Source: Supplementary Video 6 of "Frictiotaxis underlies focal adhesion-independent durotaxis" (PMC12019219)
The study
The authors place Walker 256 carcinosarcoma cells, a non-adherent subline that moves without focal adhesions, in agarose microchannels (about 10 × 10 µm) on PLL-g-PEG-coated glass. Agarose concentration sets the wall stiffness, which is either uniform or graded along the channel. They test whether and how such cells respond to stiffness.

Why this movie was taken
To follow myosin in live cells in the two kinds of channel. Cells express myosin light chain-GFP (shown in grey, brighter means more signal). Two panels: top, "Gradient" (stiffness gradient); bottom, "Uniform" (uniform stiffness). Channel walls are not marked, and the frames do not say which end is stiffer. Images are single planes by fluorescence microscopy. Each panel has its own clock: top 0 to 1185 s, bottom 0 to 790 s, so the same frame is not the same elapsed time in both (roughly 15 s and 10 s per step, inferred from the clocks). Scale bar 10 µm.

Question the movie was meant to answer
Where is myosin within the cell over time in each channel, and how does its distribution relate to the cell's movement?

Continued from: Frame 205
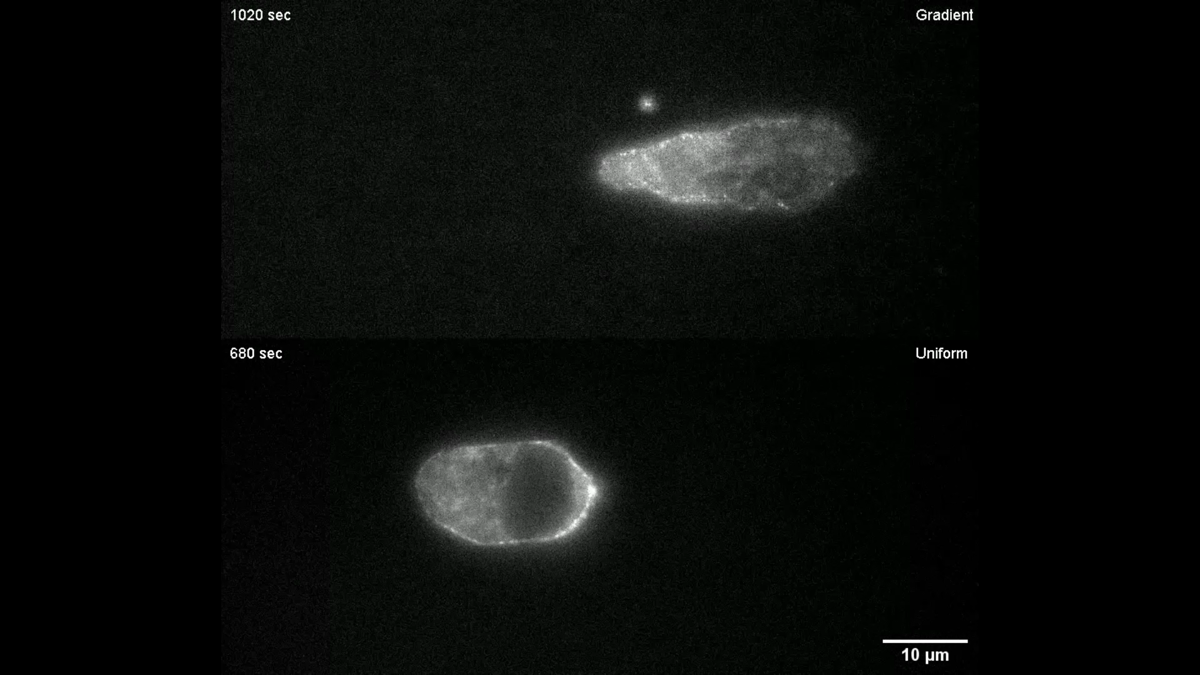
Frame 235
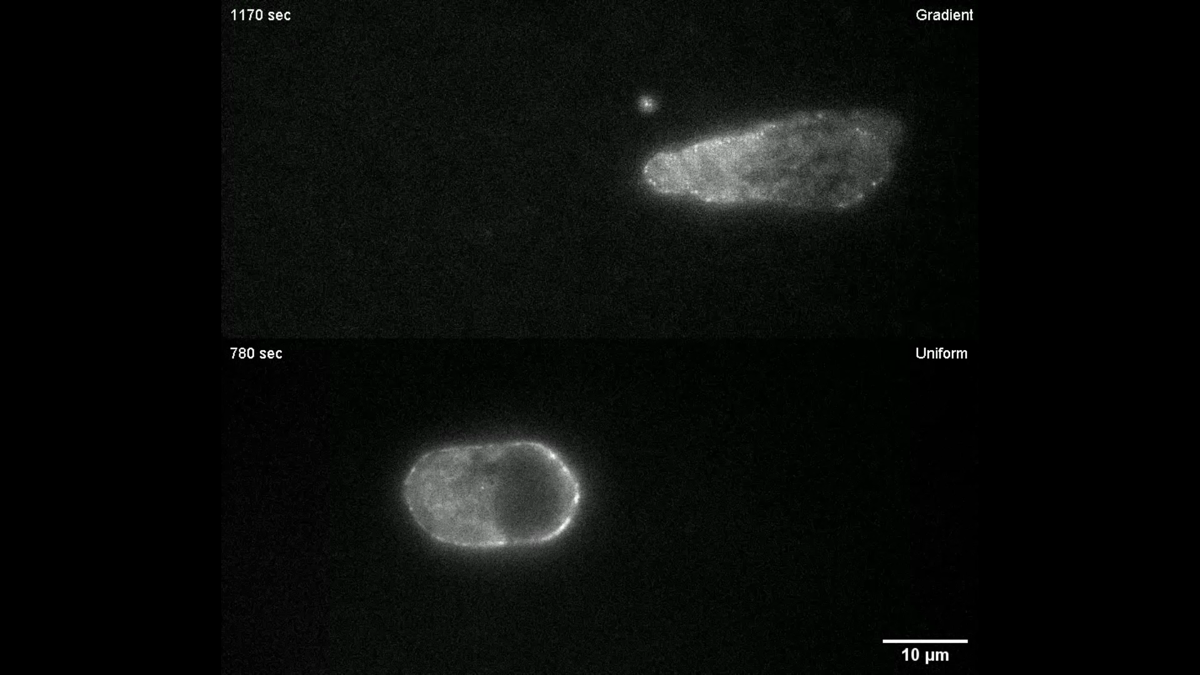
The gradient cell keeps its direction, replacing one front site with another. A smooth lobe, probably a bleb, carries the upper front corner forward about 1.5 µm by 1065 s. The leading edge then pauses until 1095 s while the myosin-rich rear gains a similar distance and the lower corner fills. A new bulge advances the front at 1110 s, leaving an oblique myosin-lined band inside, probably old cortex. The band fades as puncta dot the lower edge, and by 1170 s a lobe swells beyond the myosin-lined upper corner. Each end gains about 5 µm, and the rear tip narrows into a myosin-lined knob.

The uniform cell continues its reversal, its two ends now moving almost together. Its rear retracts about 2 µm at an even pace over the 100 s and its front gains about 1.5 µm, so protrusion nearly keeps up with retraction. The pointed tip rounds off as its myosin focus spreads into an arc, then separate patches. Total signal in this cup does not fall, so filaments are probably redistributing or turning over rather than disassembling. Cortical myosin remains stronger behind the probable nucleus, so the polarity outlasts the focus.

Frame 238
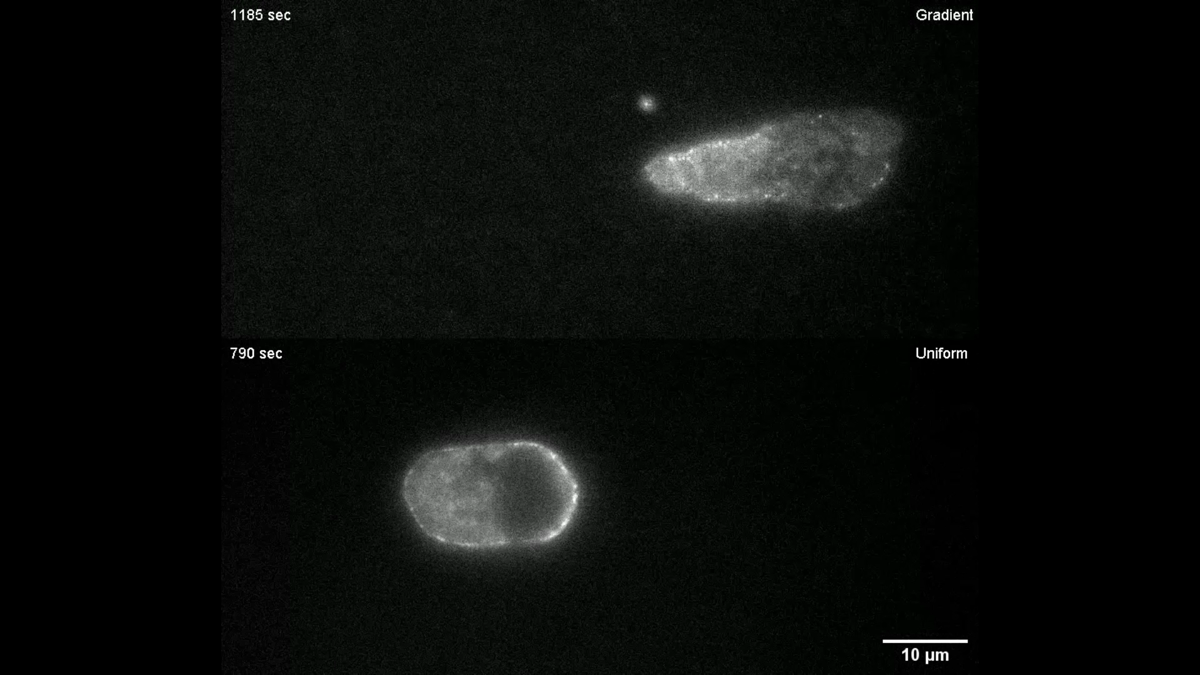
The gradient cell pauses at both ends while its rear tip probably contracts. The knob narrows to a point without advancing, and myosin puncta brighten where its neck was, with faint curved bands crossing the tail there. Local squeezing and folding of old cortex could produce this pattern, although a slight focus change could also sharpen the bands. At the front, myosin still lines the lower edge, while the upper lobe stays smooth and fills only slightly as the old cortical arc inside fades. The rebuilt cortex and the still-bare membrane thus sit side by side at one front.

The uniform cell barely changes: its rear draws in about 0.3 µm, its front stays put, and cortical myosin still cups the probable nucleus.

Over the movie, each cell moved with a leading end poorer in cortical myosin than its flanks or trailing end; the gradient cell stalled when its front became lined, and the uniform cell reversed as a cortical cup grew at its front. With one cell per condition and the stiffer end unmarked, a stiffness effect remains unresolved.

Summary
These cells probably move by contracting a myosin-bearing cortex at the rear and sides while weakly lined membrane yields at the front. In earlier work, wall friction converted the resulting rearward cortical flow into thrust. The gradient cell kept one direction for 1185 s, its front advancing about 40 µm. Myosin-poor lobes, probably blebs, repeatedly carried the front forward between pauses. Myosin puncta then lined much of the new edge, most completely at 495–570 s, when the front nearly stalled; renewed blebbing from 585 s broke that stall. Its tail was drawn into the body by 570 s. The uniform cell's rear advanced about 8 µm, steadily until about 230 s and then slowing to a halt near 340 s. Cortical myosin rose at its stalled front from about 400 s, first as passing streaks, while the probable nucleus was squeezed long. The streaks joined into a band by 510 s and met at a bright tip by 580 s. That end retracted from about 500 s while the old rear rounded and pushed out slowly. By 790 s a shorter cell was moving back, with cortical myosin cupping the probable nucleus.

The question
The movie answers partly. In the gradient cell, myosin stays richer in the trailing body and tail while the advancing lobes are poor in it (0, 180, 870 and 1185 s), although the bias weakens during the stall at 570 s. In the uniform cell, cortical myosin first lies mainly along the flanks, with a poorly lined front (0–380 s), then gathers at the old front (400–580 s) as that end becomes the rear. Its cytoplasmic pool stays at the opposite end, so cortical placement matches direction better. Frontal streaks precede retraction by about 100 s, but causation is untested. One cell per condition and an unmarked stiffer end leave any stiffness effect open.

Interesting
1. The uniform cell reverses its cortical myosin but not its cytoplasmic pool. The nucleus may simply exclude cytoplasm from the new rear, so bulk signal is a poor polarity readout. I am fairly sure of the pattern. Co-imaging a volume marker, cortical actin and a nuclear label would test the explanation.

2. The probable nucleus lies close to the front and elongates between 380 and 480 s, as that end gains cortical myosin, then rounds up as it retracts. In confined breast cancer cells, nuclear deformation raises myosin II contractility through cPLA2 (PMC12675006). The link here is speculative, since flank myosin may squeeze the nucleus rather than respond to it. Tracking nuclear shape before many reversals, and inhibiting cPLA2, would test it.

3. The gradient cell leaves myosin-lined arcs inside new front lobes (615–645, 765 and 1110 s), and its front stalls when well lined. Membrane probably detaches from old cortex, and rebuilt cortex may set the pace of blebbing. I am moderately confident of detachment, less of pacing. Imaging membrane, actin and ezrin together, then changing membrane–cortex attachment, would separate detachment from cortical rupture.

